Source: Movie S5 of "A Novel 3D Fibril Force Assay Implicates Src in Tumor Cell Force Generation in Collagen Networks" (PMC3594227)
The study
The authors built an assay in which human breast cancer cells (MDA-MB-231) sit in a 3D network of collagen I fibrils bonded to a soft polyacrylamide gel seeded with tracer beads. Bead displacements are used to calculate the forces cells exert. They compare cells stably expressing GFP-tagged wild-type Src kinase with cells expressing a GFP-tagged constitutively active mutant, Src(Y527F).

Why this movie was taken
It is the example of a live cell with constitutively active Src in the assay; a companion movie shows a wild-type Src cell. Green is GFP-Src in the cell, magenta is fluorescently labelled collagen, cyan is 0.5 µm beads in the gel. The large panel is the XY maximum projection; the narrow side and bottom panels are the two vertical projections, with collagen and gel on opposite sides of the main bead line. Spinning disk confocal, 20x, 1 µm z-steps. The methods give one stack every 20 min for 8 h; no clock is printed. The scale bar is labelled 40 µm. The paper does not explain any frame lacking green signal.

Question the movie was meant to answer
How do the cell's shape and position, the surrounding collagen fibrils and the beads behave over time?

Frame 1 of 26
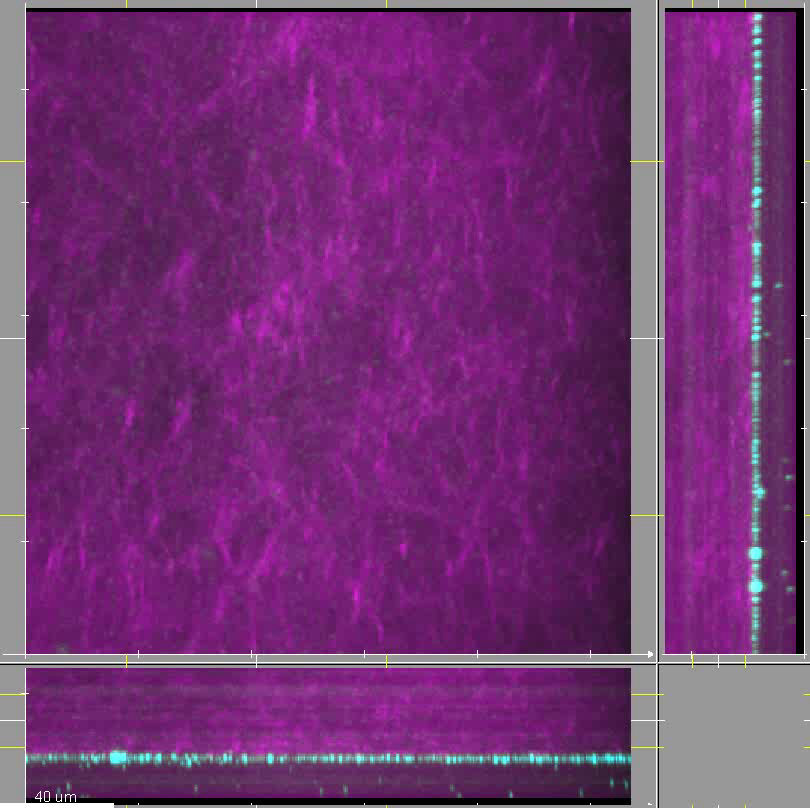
The system is a breast cancer cell's mechanical surroundings: a collagen I fibril network bonded to a soft polyacrylamide gel. MDA-MB-231 cells normally grip collagen through integrin adhesions and pull on it with actomyosin. Because the fibrils are anchored to the gel, that pull should pass into it and displace the beads, whose movement gives the force. Src kinase regulates adhesion assembly and turnover, and the Y527F mutation removes the C-terminal tyrosine whose phosphorylation holds Src closed, so the kinase stays active. The experiment asks how such a cell shapes itself, moves and loads its matrix.

No GFP-Src cell is evident here, so this frame shows the matrix without a visible cell pulling on it. Short fibrils form a loosely oriented mesh with one denser, brighter patch near its middle, which could be uneven polymerisation or the mark of a cell that was there. Most beads form a nearly straight layer at the collagen–gel boundary, with a few deeper in the gel. The cell's absence is unexplained, but 26 frames is one more than an 8 h series at 20 min needs, and the wild-type companion movie also opens without its cell, with thickened collagen where the cell sits afterwards. This is therefore probably a force-free reference, perhaps taken after the cell was removed.

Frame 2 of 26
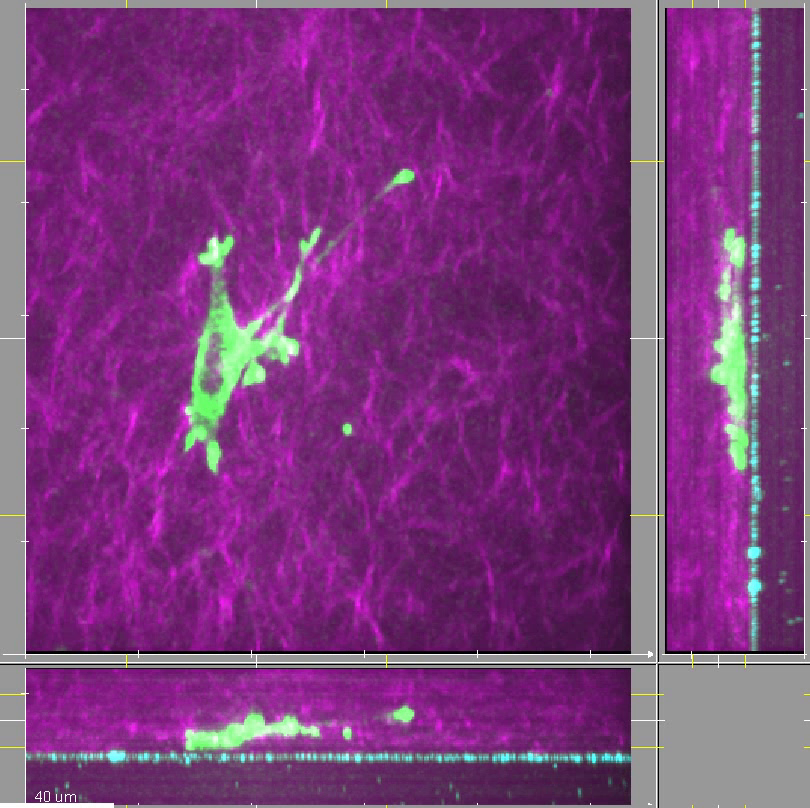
The constitutively active Src cell is now in the network, already fully polarised and branched. A cell could hardly settle, spread and extend such long arms within one 20 min interval, and the same bead landmarks lie in the boundary layer, so this strengthens the guess that frame 1 is a separate cell-free reference. The fibrils look sharper even far from the cell, so that difference probably reflects imaging rather than remodelling, and the dense patch of frame 1 lies close to where the upper arms leave the body.

GFP-Src fills the body and protrusions but is weaker over an oval that is probably the nucleus. The body lies just above the gel, while one very thin process ends in a swollen tip higher in the collagen. Other arms end in forked or lobed tips, probably probing and gripping fibrils, with Src promoting adhesion turnover there. The bead layer stays flat in depth, but compared with frame 1 the beads beyond both ends of the cell sit up to about 1 µm closer to it. If frame 1 is unloaded, the cell is already pulling the gel inward from its two ends. The small isolated GFP spot may be a cell fragment.

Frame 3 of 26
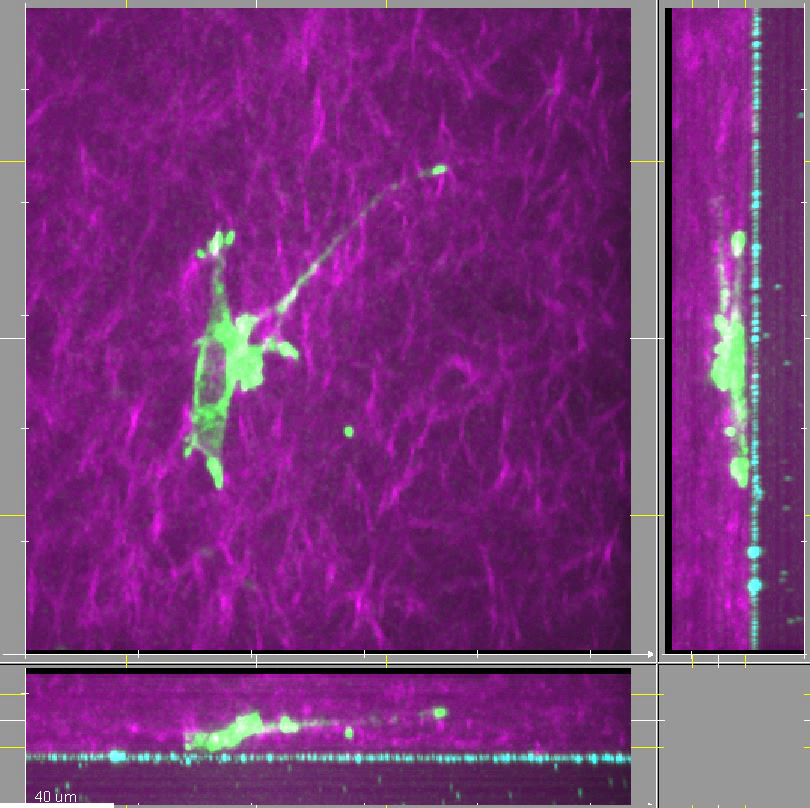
The active-Src cell redistributes its protrusions while its nucleus stays nearly in place, so it is probing rather than migrating. The thin process carries its tip about 13 µm farther through the collagen in about 20 min, now along a curved path, perhaps guided by fibrils, while the tip itself shrinks. The shorter forked arm beside it is no longer distinct: it has retracted or collapsed onto the long process, whose base is now brighter.

The side lobes have filled into a broad mass beside the nucleus, higher above the gel than the opposite end. That lower end is fainter but still anchored, and one of its tips has lengthened slightly. Cytoplasm has probably flowed toward the side mass, though thinning could also explain the fading. Fast adhesion turnover under active Src would suit this reshaping, but adhesions are not labelled.

Nearby fibrils keep their arrangement and beads move by less than about 0.5 µm in this interval, so the inward pull at the two ends simply persists while the protrusions change.

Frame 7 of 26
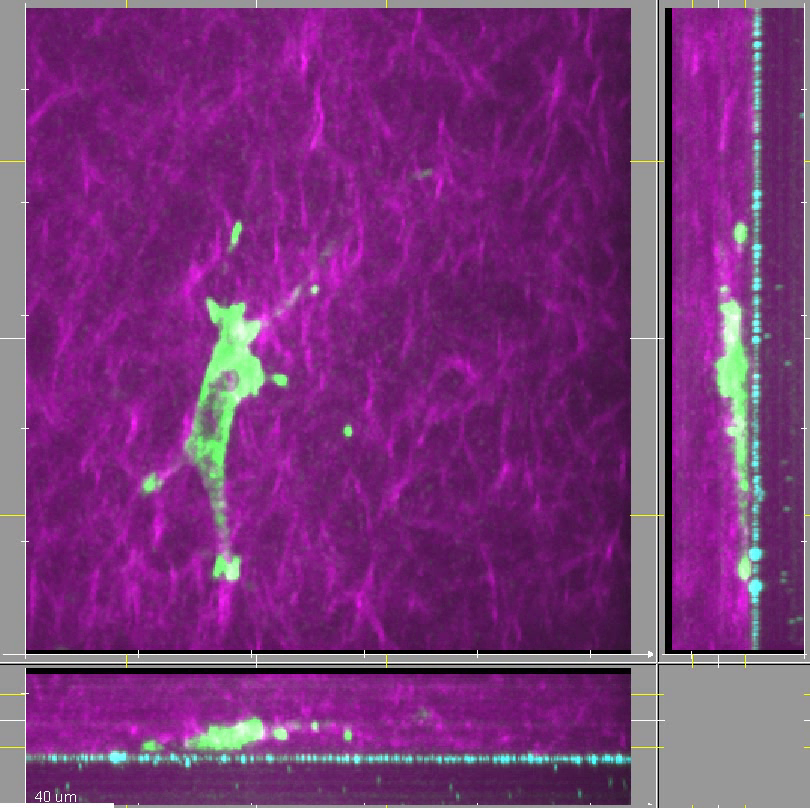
The active-Src cell is reversing its reach, withdrawing arms on one side while building new ones at the lower end that looked thin and fading earlier. That end was not being abandoned: its main tip advances about 33 µm over roughly 80 min, spreads into a forked foot close to the gel, and a second side arm lengthens to a swollen tip.

The foot pulls on the gel as it grows. Beads ahead of it slide back toward the cell body, reaching about 1.5 µm from their frame 1 positions around frame 5, then return to within about 0.5 µm as the foot passes over them. The load therefore probably sits near the advancing tip, gripping fibrils in front, and is released once the grip moves on.

The opposite arm first thins, then its shaft empties abruptly within one interval, leaving a blunt body edge that soon sprouts new horns. The curved process also fades, with beads of cytoplasm along it. Both far tips stay roughly where they were as their shafts vanish, so they probably remain stuck to collagen, on threads too thin to see or as fragments. Rear adhesions may thus outlast the cytoplasm behind them. The presumed nucleus shifts modestly toward the lengthening arm.

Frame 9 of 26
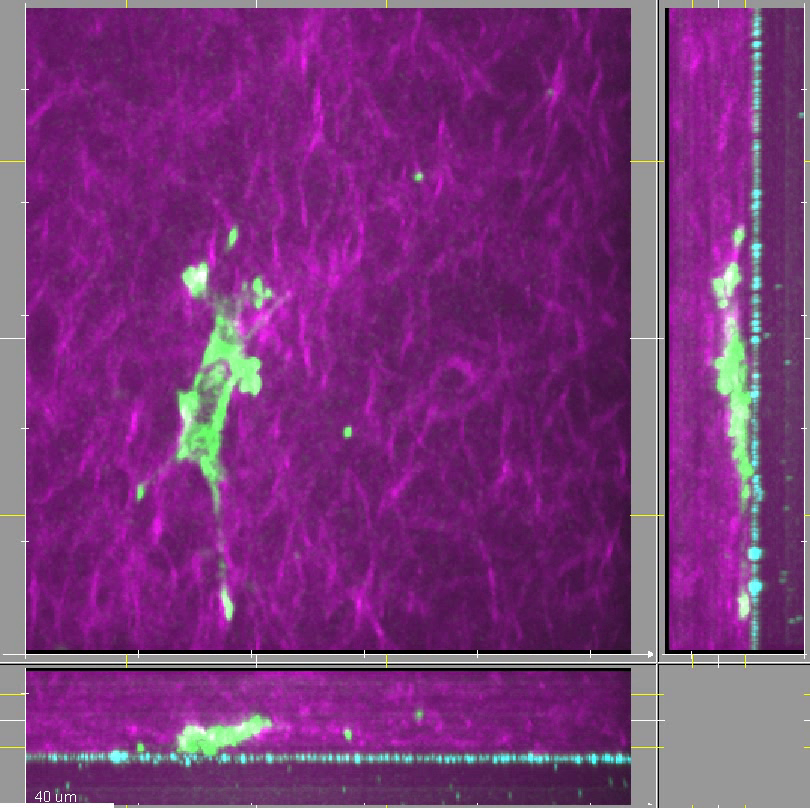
The active-Src cell is pushing out protrusions at both ends while its body stays in place, so the earlier reversal of reach was only partial. The blunt upper edge sends its new horns outward, and within 40 min they become swollen, lobed tips on faint stalks. The lower foot advances about 13 µm more, onto the fibril streak ahead of it, and narrows to a spindle, which suggests the fibril is guiding it. Its shaft thins as the tip advances, so cytoplasm is probably shifting to the tip or draining back to the body.

The long curved process shortens to a stub and its far tip rounds into a compact spot, now probably a fragment. The other stranded tip briefly shows a thread to the body, favouring a surviving tether there. One side bud is drawn in while a lobe appears on the opposite flank. This turnover fits labile adhesions. Beads near the foot hold within about 0.5 µm of their frame 1 positions, and fibrils beside the opposite flank have been drawn in by only about 0.4 µm since the cell first appeared, so the spindle advances under a weaker pull than the earlier foot did.

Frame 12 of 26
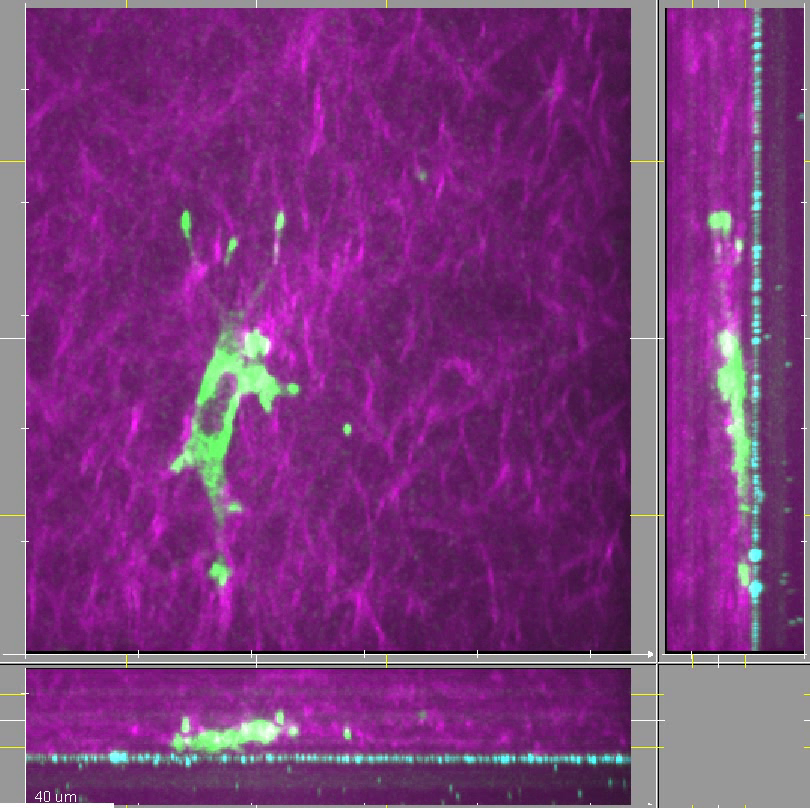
The active-Src cell again shifts its reach to the upper end, where two arms advance about 20–25 µm in an hour while the nucleus barely moves. Their lobed tips first shrink, then advance as compact spindles high in the collagen, trailing stalks that stay traceable before thinning. A collagen-rich knot persists where one stalk bends, probably a fibril it follows or has gathered.

The lower foot, by contrast, holds at first, then rounds up and slips back about 15 µm along its own path, so its earlier grip on the fibril was temporary. The side arm nearby withdraws almost to the body. The flank lobe beside the nucleus grows fingers, then a bright swelling, perhaps fed by cytoplasm returning from these arms.

Such rapid switching fits short-lived adhesions under active Src, though contractility or fibril layout could also drive it. Beads beyond the upper end have eased up to about 0.8 µm away from the cell since it first appeared, so the pull stored there has partly relaxed after the old upper arms withdrew. The foot's slip brings no comparable bead recoil, which suggests it carried little load by then. One isolated spot dims abruptly, possibly a decaying cell fragment.

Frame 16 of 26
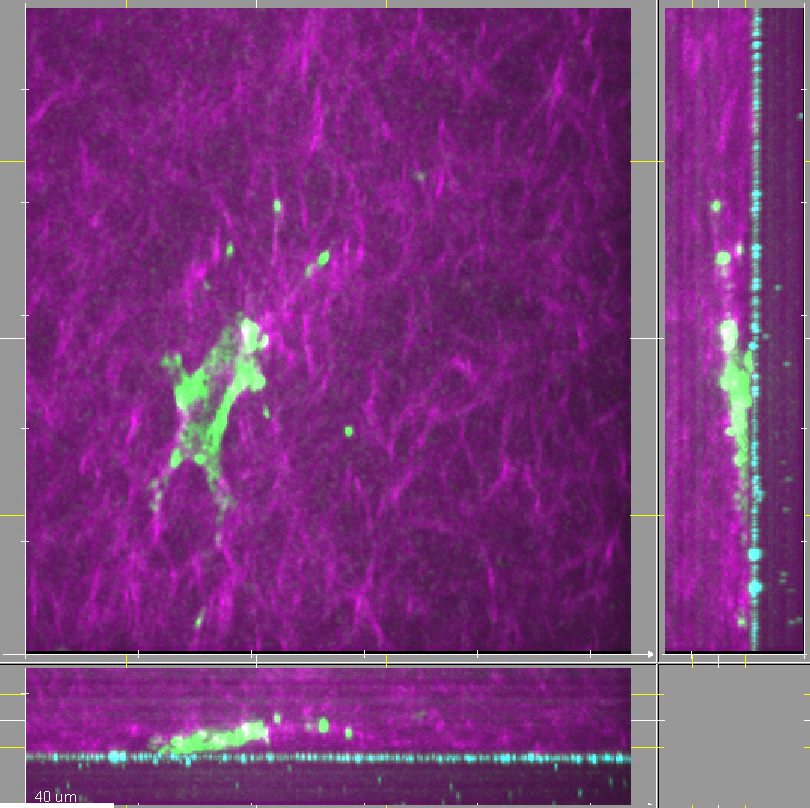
The active-Src cell switches its reach yet again and, in the same hour, pulls hard on the gel beside its body. Lobes on the opposite flank broaden close to the gel, and from frame 14 the beads next to that flank slide toward the cell, by 2–3 µm at frame 16, over a patch reaching some 30 µm from the cell. This loading is larger than anything at the arm tips earlier, so the gel-level flank is probably now the main grip.

The lower foot reverses its slip, re-extends in a forked form within one interval and ends almost 20 µm from where the slip had left it, off to one side of its former track. As the tip advances, its shaft breaks into beads and empties, leaving a stranded spot and a short, ragged stump. Cytoplasm has probably drained back while the tip stayed stuck to collagen, as in the earlier upper arms.

At the upper end, the bright swelling sends a new arm about 35 µm along a collagen-rich track, fast at first and then slower. Its neighbour withdraws roughly 15 µm in one step, and another tip shrinks in place. A club-shaped side arm grows and drains within an hour. The nuclear region barely moves, so neither the competing protrusions nor the stronger pull produces net migration.

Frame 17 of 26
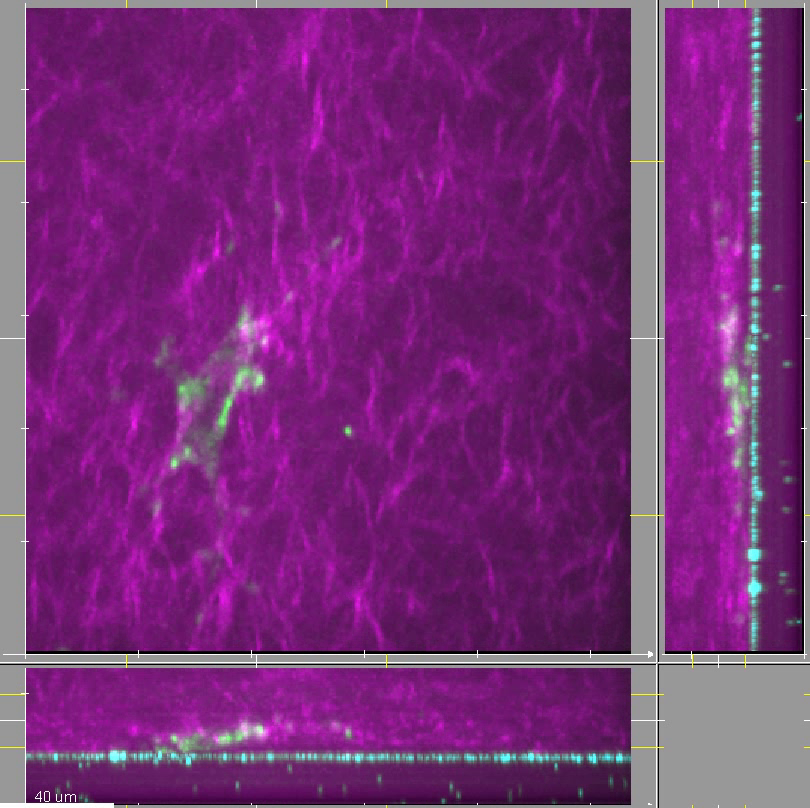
The cell's GFP-Src signal drops sharply within one interval, yet its outline stays in place, so this is not a retraction like the earlier ones. The nuclear region, flank lobes and forked lower end remain recognisable as a faint ghost, brightest along one edge and in a few spots, while the lower stump and stranded tips almost vanish.

The drop is most likely an imaging change. Background speckle falls and fibrils sharpen even far away, and the isolated spot probably looks unaffected because it was bright enough to saturate, although the stranded tips fade more than it does. Gradual bleaching fits poorly with such an abrupt fall.

The matrix argues that the cell is alive and still contracting. Beads beside the opposite flank remain drawn about 2.5 µm toward it, as in the frame before, and fibrils keep their arrangement. A cell that had died, leaked or been lysed should have let this load go, and no such recoil appears.

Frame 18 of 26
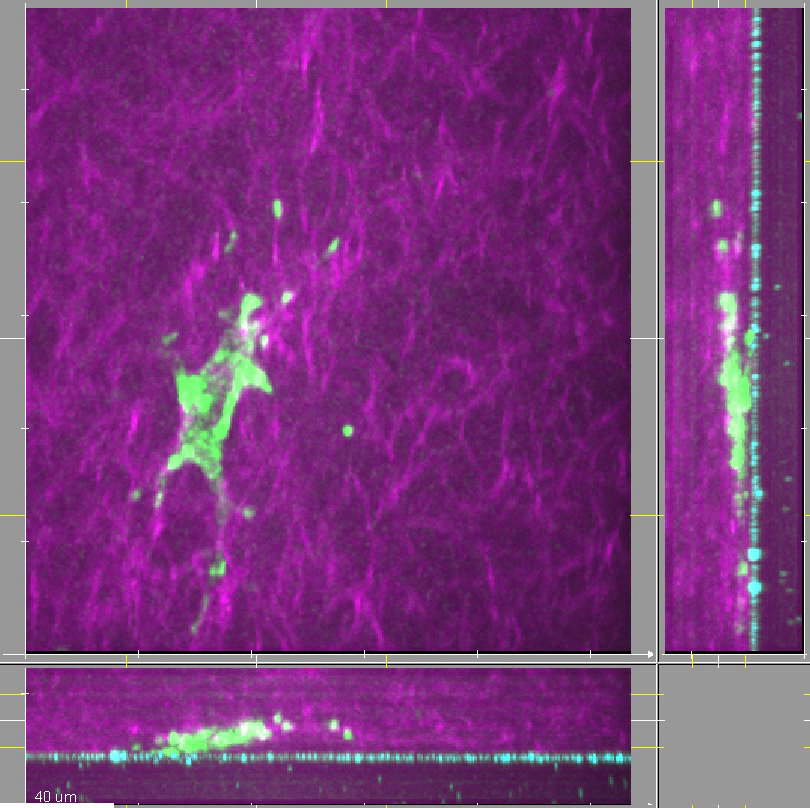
The active-Src cell again shows strong GFP-Src in the body, lobes and detached-looking tips together, as expected if the previous dimming was a temporary change in acquisition or display. The background speckle returns at the same time.

The cell itself changes only modestly. Its nuclear region stays put, and the upper stranded tips hold their positions, consistent with lasting attachment to collagen. The flank lobe now ends in a sharp point and the upper horn looks longer and blunter, perhaps new protrusion, though the dim previous frame may have hidden their edges. The lower arm remains a thin, broken trail with a brighter bead partway along, so its cytoplasm has not refilled the shaft.

The pull on the gel continues. Beads beside the opposite flank are still about 2.3 µm toward the cell, and a finger of that flank lies right on the gel next to them, so it is probably where the cell grips.

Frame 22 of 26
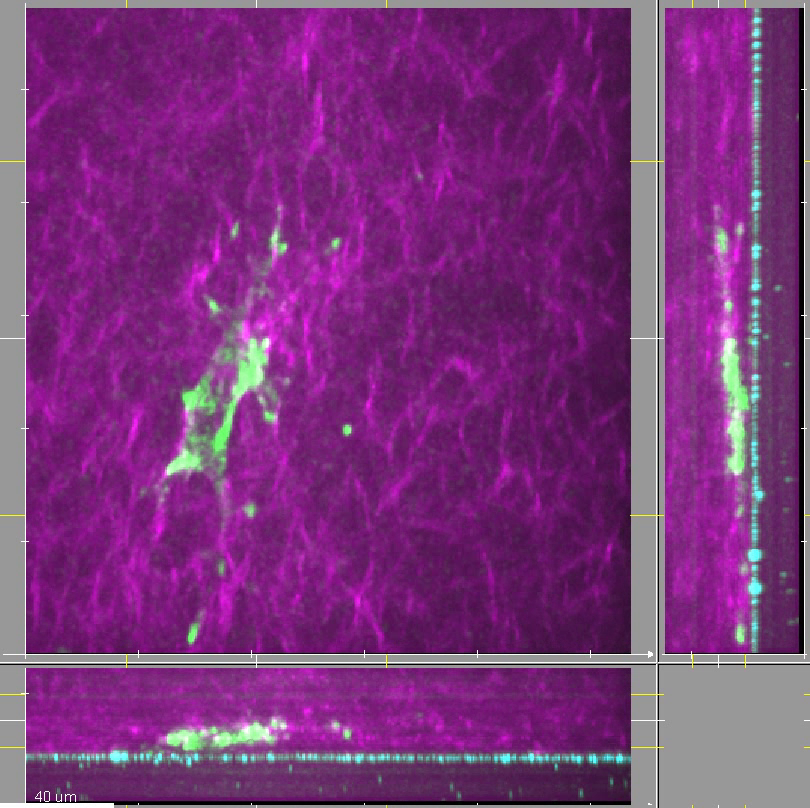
The active-Src cell renews its reach at both ends while its pull on the gel beside the opposite flank eases. Beads there, drawn in by up to about 2.8 µm at frame 19, slide back to about 1.6 µm by frame 22 as the finger lying on the gel fades, so that grip is probably being let go. Nearby fibrils stay drawn in by nearly 1 µm, so some of the inward shift outlasts the strongest pull.

The upper horn lengthens into a slender arm along the collagen-rich track, its tip forking partway and advancing about 25 µm in about 80 min. It nearly reaches an older stranded tip, whose spot shrinks to a thin streak, so the new arm has probably followed the same path and may have rejoined that remnant.

At the lower end, the thin far segment swells into a bright spindle within the first 20 min, then creeps only about 5 µm. The bead midway shrinks while the shaft stays thin, so cytoplasm may have passed along a surviving tether. That weakens the idea that this tip was cut off. The pointed flank lobe narrows into a finger with a swollen tip, and the body thins as the upper arm grows, suggesting it supplies cytoplasm. The nuclear region stays put.

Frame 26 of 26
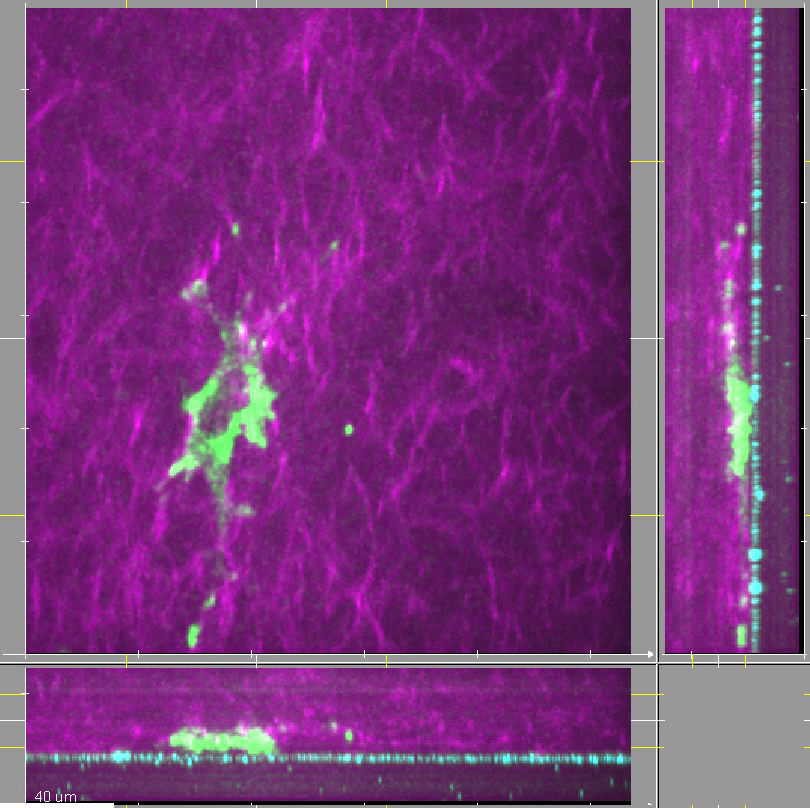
The active-Src cell abandons its long upper arm, moves its bulk onto the flank beside the nucleus and starts a new strong pull there. The arm's tip first swells into a club, then shrinks within one interval and is gone by the end. A neighbouring tip meanwhile advances about 9 µm and becomes lobed. The nearby flank finger merges into a broad, spiky lobe reaching down to the gel boundary, probably filled partly by returning cytoplasm. As it does, beads beside this lobe slide toward the cell, about 1 µm at frame 25 and over 2 µm at frame 26, while the older pull on the opposite flank has weakened to about 1.4 µm. The grip has thus probably moved to the new gel-level lobe.

The lower shaft refills from the body while its bead swells and then shifts toward the nearly stationary far tip, before both thin again. The side spot briefly shows a stalk to this shaft. These links strengthen the case for living tethers; the lower tip was not truly stranded.

The nuclear region still barely moves, so eight hours of vigorous probing leave little net migration. They do leave the matrix strained: fibrils around the cell have been drawn in by roughly 0.5–1 µm since it first appeared, while distant ones have hardly moved.

